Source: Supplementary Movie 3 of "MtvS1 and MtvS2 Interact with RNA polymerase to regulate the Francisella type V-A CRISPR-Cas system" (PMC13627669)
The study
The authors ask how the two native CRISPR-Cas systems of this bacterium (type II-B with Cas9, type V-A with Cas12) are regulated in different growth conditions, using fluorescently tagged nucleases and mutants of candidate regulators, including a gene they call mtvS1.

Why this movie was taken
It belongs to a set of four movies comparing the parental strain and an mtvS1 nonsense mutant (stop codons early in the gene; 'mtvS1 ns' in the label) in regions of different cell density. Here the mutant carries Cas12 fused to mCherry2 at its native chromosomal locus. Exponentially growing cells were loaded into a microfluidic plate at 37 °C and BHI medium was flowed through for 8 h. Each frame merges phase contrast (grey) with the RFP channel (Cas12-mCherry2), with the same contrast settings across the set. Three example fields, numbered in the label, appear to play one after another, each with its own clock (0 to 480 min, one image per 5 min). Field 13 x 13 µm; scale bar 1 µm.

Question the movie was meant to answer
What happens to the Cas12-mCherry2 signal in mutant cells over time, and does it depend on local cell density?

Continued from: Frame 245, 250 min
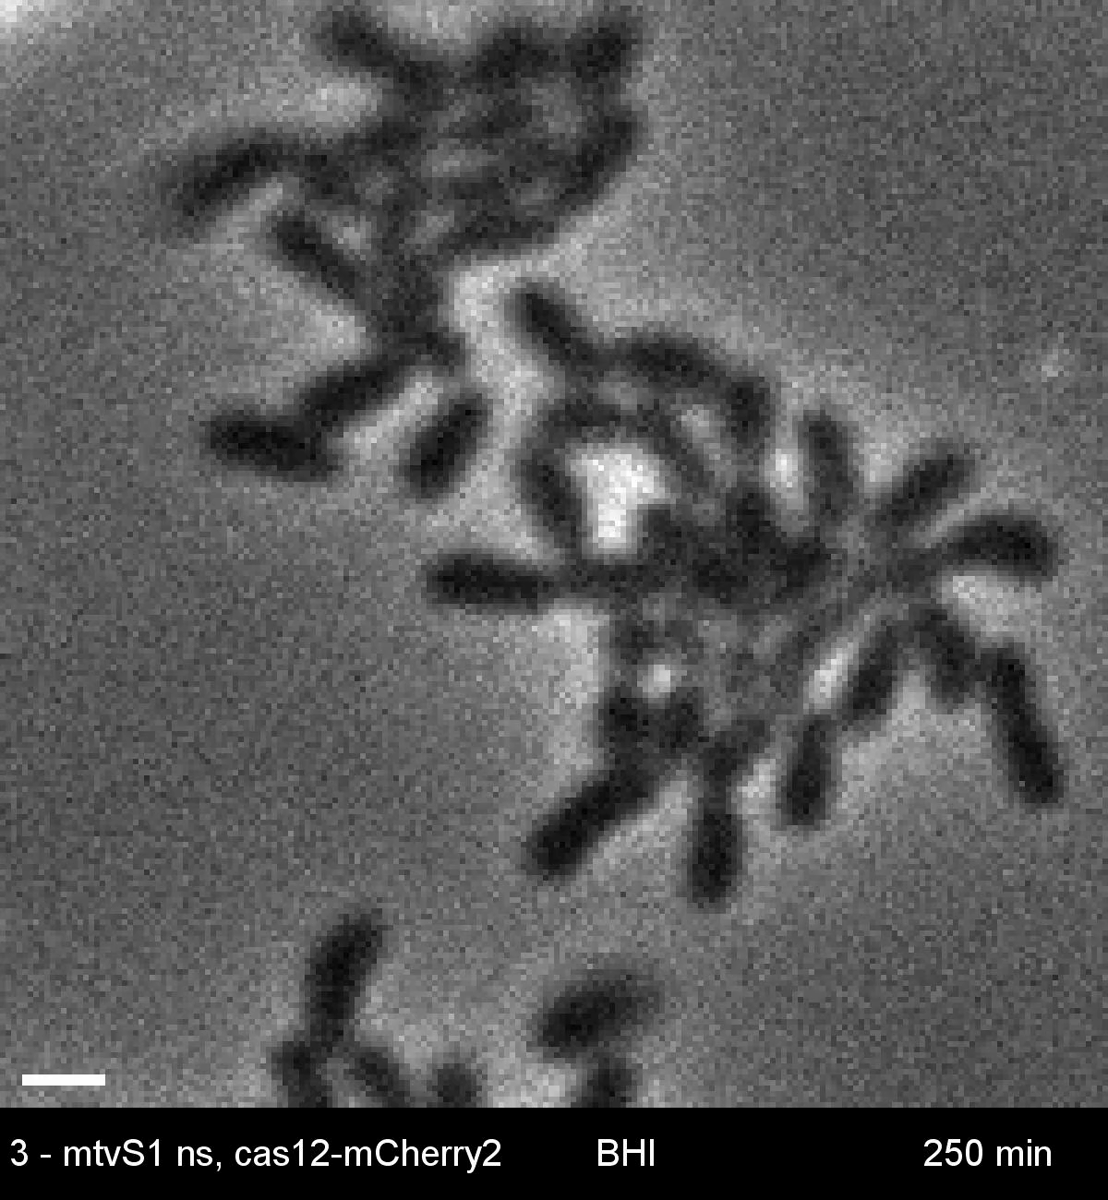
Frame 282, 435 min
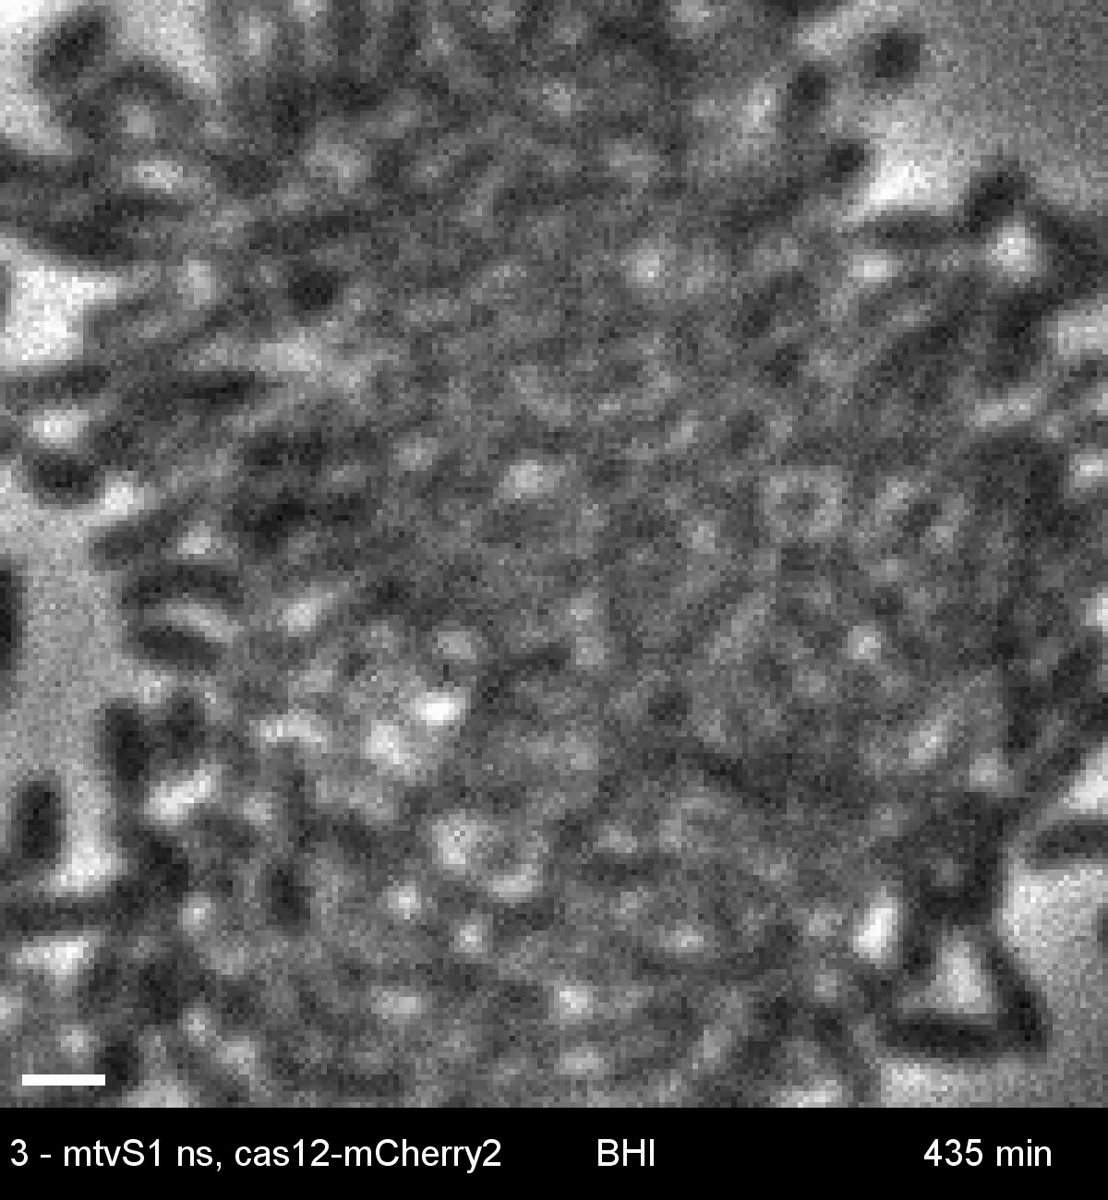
The mutant lineages have fused into one crowded colony spanning most of the field, and Cas12-mCherry2 stays undetectable, now under heavy crowding in all three runs. The two founding lineages touch by about 270 min, and at nearly the same time a rod of the incoming lineage reaches the colony; that junction broadens by about 310 min. Growth from both sides then squeezes medium at this last junction into a bright pocket at 375 min, a small spot at 405 min and scattered remnants now.

The interior becomes a mosaic outward from the former star's centre, starting by about 310 min. Small round profiles, one ring-like, are probably rods tipped end-on, as expected if confined growth pushes cells upward. Slow pole separation still shapes the edge: an incoming rod bends by 260–280 min and is a sharp L by 310 min. Outward-pointing rods persist until at least 340 min.

Parental colonies at this clock time already show Cas12-mCherry2 across their packed interiors, so the contrast with this dark interior now points to low Cas12 synthesis. Their signal also shows that a packed interior need not be too poor in oxygen for mCherry2 to mature. This colony reached about 90% cover only near 390 min, however, so it has had less time than the parental ones.

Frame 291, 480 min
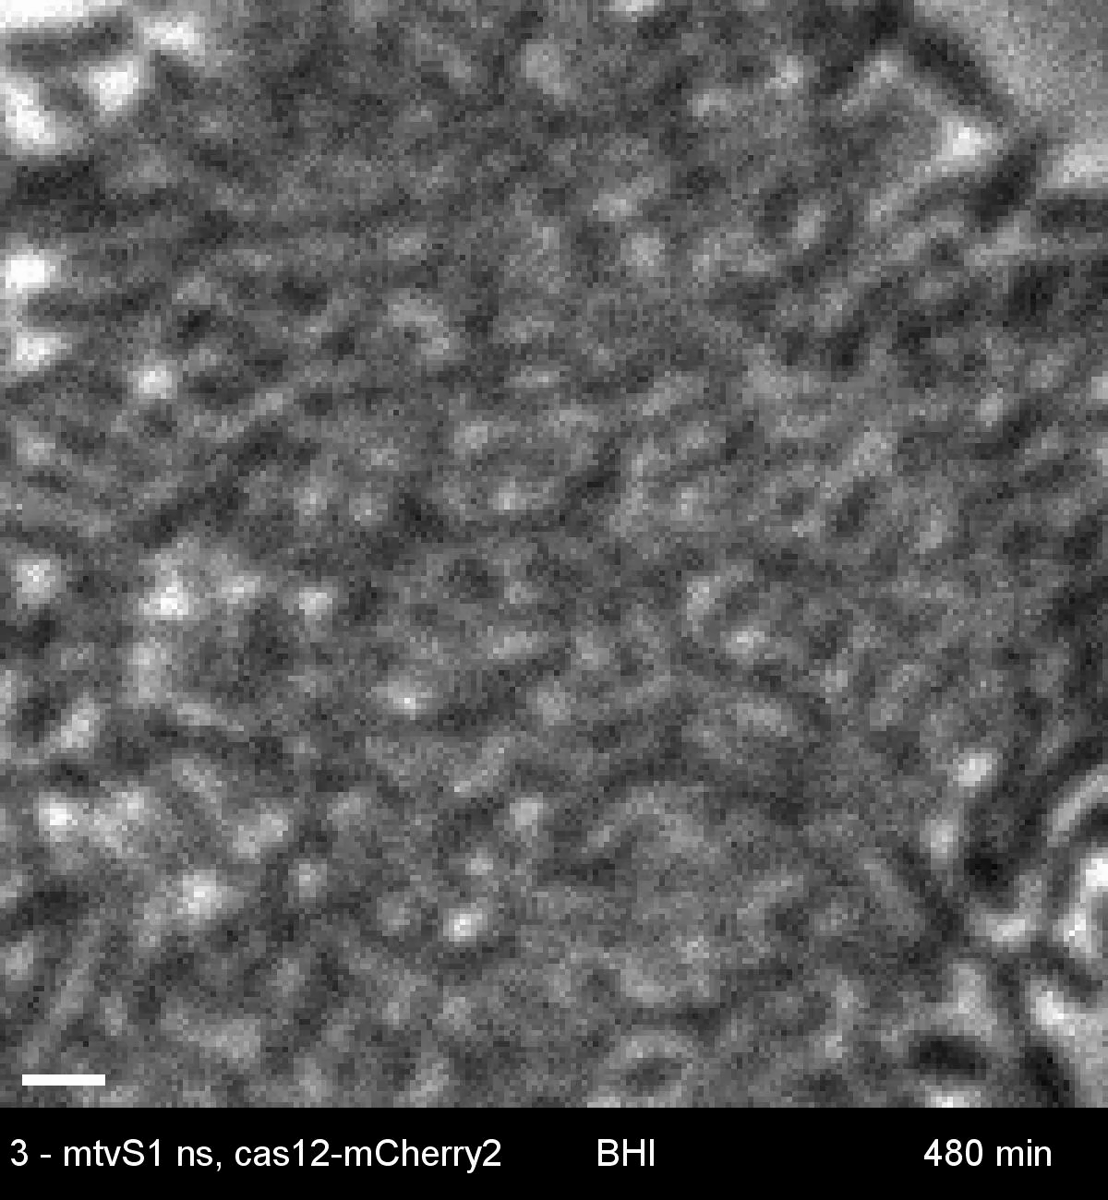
The crowded mutant colony closes its last large bay by collective growth, and Cas12-mCherry2 still stays undetectable as the third run ends. The bay between the colony front and the incoming lineage's flank is about 1.2 µm wide at 435 min. By 440–450 min, cells from beyond the field edge and rods on the colony front fill most of it, leaving a pocket that shrinks more slowly and is gone by 480 min. Single rods doubling hourly lengthen too little to do this, so growth throughout the colony probably pushes whole fronts together.

On the opposite margin, the rods framing a triangle of medium are squeezed together by 450–460 min, then displaced into a cross-like arrangement. Sharp outlines now survive mainly beside the remaining medium, consistent with further stacking, though softer focus may contribute.

In all three fields, neither low nor high density brings visible Cas12. Parental colonies shown with the same stated contrast do light up at high density by this time, and only weakly in sparser regions, so the mutant most likely fails to raise Cas12 synthesis when crowded. Whether mtvS1 acts directly on Cas12 production cannot be seen here. A weak rise also remains possible, because the mutant display shows none of the faint RFP speckle that the parental one shows even in empty medium.

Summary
Cas12 level reflects synthesis minus degradation and dilution by growth. In this *F. novicida* mtvS1 mutant, cells divided about hourly in flowing BHI, yet Cas12-mCherry2 never rose above the phase image in any of three fields. Field 1 went from two cells to about 28 by 190 min. Its two lineages met by about 235 min and formed a packed colony by 360–375 min. Field 2 went from two cells to about 35 by 265 min, met neighbouring lineages at 355–430 min and was heavily crowded by 450 min. Field 3 went from three bodies to about 45 cells by 250 min; its lineages touched by about 270 min and had fused broadly by 310 min.

Sisters stayed in contact at their poles, then pivoted into Vs or slid side by side, so each lineage folded into a cluster. Clusters merged as growth squeezed out the medium between them. Interiors then blurred into a mosaic, probably of tilted and stacked cells, and nearly filled the fields by 480 min.

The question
Cas12-mCherry2 stays undetectable throughout, in isolated cells (0 min in all fields), moderate clusters (field 2, 265 min; field 3, 250 min) and packed colonies (375–480 min), so the mutant shows no visible dependence on density or time. The only RFP marks are tiny and not cell-shaped: a one-frame streak in open medium (field 2, 125 min) and isolated pixels (field 2, 450 min; field 1, 480 min).

The parental movies make this informative. At high density, parental Cas12-mCherry2 becomes clear from about 390 min, some 60–105 min after cells cover 90% of the field, and is strong in packed interiors by 480 min; in sparser parental regions it rises only weakly and later. Mutant fields had similar cover for about 120, 75 and 90 min, so field 1 is the firmest test. Lit parental interiors also make poor oxygen an unlikely reason for a dark mutant. The visible induction at high density therefore most likely needs intact mtvS1, though these movies cannot show how. Because the mutant display lacks even the faint RFP speckle seen in empty medium in the parental movies, a basal level or weak rise could lie below its floor.

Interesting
First, sisters keep polar contact after constriction, and this folds lineages into Vs, stars and side-by-side rods (field 2, 60–190 min; field 3, 55–145 min). Slow envelope separation or sticky poles could cause it. I am confident of the contact, not of its cause. Membrane dyes, septal hydrolase mutants and a quantitative comparison with the parental strain would test it, and show whether mtvS1 matters.

Second, some rods bend where they later divide: field 1's curved founder pinches at its bend by 15–20 min; field 2's partner curves at 80 min and hinges there by about 120 min; a field 3 daughter bends at 65 min and hinges by about 125–135 min. An early septum may weaken the wall locally. Confidence is moderate to low, from a few cells. Imaging fluorescent FtsZ would show whether the ring precedes the bend.

Third, parental induction lags behind crowding, so it may follow accumulated cell products or slowing growth more than contact itself. No rare bright cell appears among the resolvable mutant cells, which argues against strong on/off switching there. Confidence is moderate, because stacking hides individuals and weak signal is clipped. Measuring raw RFP against local density in both strains, with an untagged control, would test both points.

